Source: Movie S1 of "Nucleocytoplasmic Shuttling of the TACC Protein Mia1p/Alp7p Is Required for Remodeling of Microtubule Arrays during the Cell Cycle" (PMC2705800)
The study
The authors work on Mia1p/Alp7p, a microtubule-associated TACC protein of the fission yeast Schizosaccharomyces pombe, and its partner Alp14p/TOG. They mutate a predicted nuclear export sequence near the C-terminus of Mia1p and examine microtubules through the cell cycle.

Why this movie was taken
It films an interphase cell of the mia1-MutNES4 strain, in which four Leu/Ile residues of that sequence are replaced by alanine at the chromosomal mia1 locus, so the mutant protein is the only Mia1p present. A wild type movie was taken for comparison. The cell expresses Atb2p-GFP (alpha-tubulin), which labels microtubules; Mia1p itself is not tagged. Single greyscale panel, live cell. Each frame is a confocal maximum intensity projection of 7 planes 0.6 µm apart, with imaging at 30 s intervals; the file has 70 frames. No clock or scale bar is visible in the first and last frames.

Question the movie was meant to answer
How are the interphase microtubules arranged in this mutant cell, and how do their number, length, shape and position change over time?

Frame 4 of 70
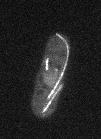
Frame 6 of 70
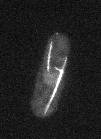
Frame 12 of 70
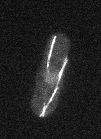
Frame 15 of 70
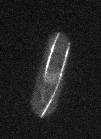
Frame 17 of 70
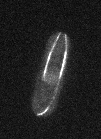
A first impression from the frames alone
Three successive bundles follow the same life history: out to tip A, back to tip B, curl at A, collapse from A. Seen: each rod appears at or near the nucleus and reaches the nearer tip (A). Its inner end later extends past the nucleus toward the other tip (B). The end at tip A then curls along the cortex, and that same end is the one that retracts (curl 23-24 then retraction 26-28; curl 36-46 then retraction 48-50; curl about 66 then retraction 68-70). The third case is less clean, because its inner end meets a prong instead of reaching the tip alone, and its curl starts about then. Known: a wild type bundle has outward plus ends on both sides, so either end could curl and collapse. Inference: a fixed dynamic end at A, with a mostly passive end at B, would produce this order. These rods may therefore be single or parallel microtubules with one plus end, not antiparallel bundles. The notes describe the steps singly, not as a repeated sequence.

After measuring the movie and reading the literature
Microtubule end order holds in two of five
In this mutant yeast cell, two of five microtubule bundles go out to one cell tip, back to the other, then curl at and collapse from the first; the other three do not, and whether only one end of the first two is active cannot be told without end markers.

What cannot be tested comes first. No movie marks plus or minus ends, so whether a rod has one active end or two is inference. The available test, whether marks on the lattice move with the inner end, gave no clear answer.

The reader proposed that three rods in one mia1-MutNES4 cell share a life history: out to the nearer tip A, back to tip B, curl at A, collapse from A. I viewed every frame and followed both sides of the cell along its axis. The full order is seen in 2 of 5 bundles. Rod 1 goes to the top, then the bottom, curls at the top and shortens from the top. Rod 2 does the mirror image. Rod 3 shortens from A too, but its inner end stays by the nucleus and reaches further only by joining a prong from tip B. Two bundles the reader did not list shrink at both ends, one clearly in frames 18-21 and one faintly in frames 48-50. After rod 2's collapse, its side regrows at A and later loses and regrows its B half, with identity uncertain around frames 58-62. A mutant neighbour in Movie S3 curls and shortens first at one tip, then at the other, then at both ends.

A fixed active end is therefore not a rule in this cell. For rods 1 and 2 themselves it stays open, and some measurements favour it. Rod 2 is uniformly thin from 8.5 to 87 px, with no bright middle, and its inner end starts moving when its outer end meets the tip, at the same speed. Rod 1's bright segment shifts away from A in frames 13-18, and its lattice in frames 18-22 correlates best at the speed of its inner end, weakly. Its length then grows 70% while its signal grows 19%, so much of that extension is rearrangement, perhaps two microtubules sliding apart. Against pushing, a bright patch in rod 2 stays still while the inner end moves about 18 px, and movement at the end's speed finds no support.

The best reading for the cell is ordinary bundles whose two ends can both grow and shrink (0.6), with pushing in at least one of the two rods possible (0.4). The paper reports few bundles and curving at tips, not this order; Figures 4 and S1 add none. The nearest paper opened, PMC4749977, measures microtubule dynamics in alp7 deletion cells. What is left as new is the order in two rods of one cell.

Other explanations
1. One plus end at A, rod pushed back toward B (first reader). As a rule for all bundles: contradicted by 2 of 5, probability 0.05. For at least one of rods 1 and 2 on its first pass: 0.4. For: the thickness, timing and displacement listed above; rod 1 remnant's profile also shifts toward B, 5.5 px/frame in frames 26-31, correlation 0.49. Against: the stationary patch in rod 2; in rod 2, no support for lattice movement at -6.5 px/frame (0.02, and -0.19 at two-frame lag), although no movement is not significant there either (0.13 and 0.29 against nulls 0.31 and 0.37). A synthetic shift of that size was recovered in 100% of trials using noise from frames 37-47, so this leans against pushing without excluding it.

2. Rod 1: two overlapping microtubules slide apart, or one shortens while the other extends. For: overlap about 30 px in frame 14, 13 px in frame 19, gone by 21 while total signal barely changes to frame 20. Against: signal rises 19% overall, so some net growth occurs. Probability 0.45 as a contributor.

3. Chance order plus a first-contact effect: the end that meets a tip first waits there longest and fails first. For: 3 of 3 listed rods first retract from A. Against: nothing decisive; n too small. Probability 0.3.

4. Projection or identity error. Explains rod 3's apparent return to B and may affect frames 58-62; does not explain rods 1 and 2, which are tracked continuously. Probability 0.03 for those two.

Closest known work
NEAREST: PMC4749977 (opened, sections): live alp7 (mia1) deletion cells have fewer arrays, growth 2- to 3-fold slower, slower shrinkage, and little change in catastrophe or rescue frequency. Same gene and same kind of imaging; the passages read do not say which end collapses or in what order.

PMC2705800 (source, opened): same strain; fewer bundles and curving, no order of events.

PMC2996303 (opened, passages): typical arrays have antiparallel minus-end overlap in the middle and plus ends cycling to both poles; 72% antiparallel segments in wild type tomograms. Differs in genotype. It cites Thadani 2009 (Curr Biol) on Mia1p crosslinking, which I did not find or read.

PMC6216294 (opened, short passage): catastrophe at cell ends in wild type.

PMC3989768 (opened, passages): minimal Mto1/2; single microtubules nucleated at free puncta, later bundled.

LEFT AS NEW: only the order of end events in two rods of one cell, and rod 2's uniform thickness.

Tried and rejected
My first reading leaned on cumulative mark tracking, with a control less noisy than the data. Repeated with a null and data-derived noise, only three sets of frames beat the null at both lags or one: stationary control in frames 37-47 (0.54 and 0.52 against 0.21 and 0.24, speed 0), rod 1 remnant (0.49 and 0.53, 5.5 px/frame), and at lag 1 only rod 1 frames 13-18 (0.44 against 0.40, 2.5 px/frame) and 18-22 (0.43 against 0.36, 9.0). Rod 3 at two-frame lag peaks at the edge of the search range (10 px/frame, 0.34 against 0.31) and is not used; a check's 10-13 px drift for rod 3 is likewise unsupported. Pair-by-pair correlations on rod 1 have repeated peaks about 8-9 px apart, so slow and fast motion can be confused.

A check slopes were contaminated by other structures and replaced by; in a check the rod 3 outer slope (14.3 px/frame, twice the others) and the top loss and regrowth slopes include joins or depend on threshold, so only positions are quoted. Correlation on frames 67-70 failed (about 0). Wild type kymographs mix several bundles. No absolute speeds. The remnant's shift in frames 26-31 may be a second microtubule growing along the first; not separable.

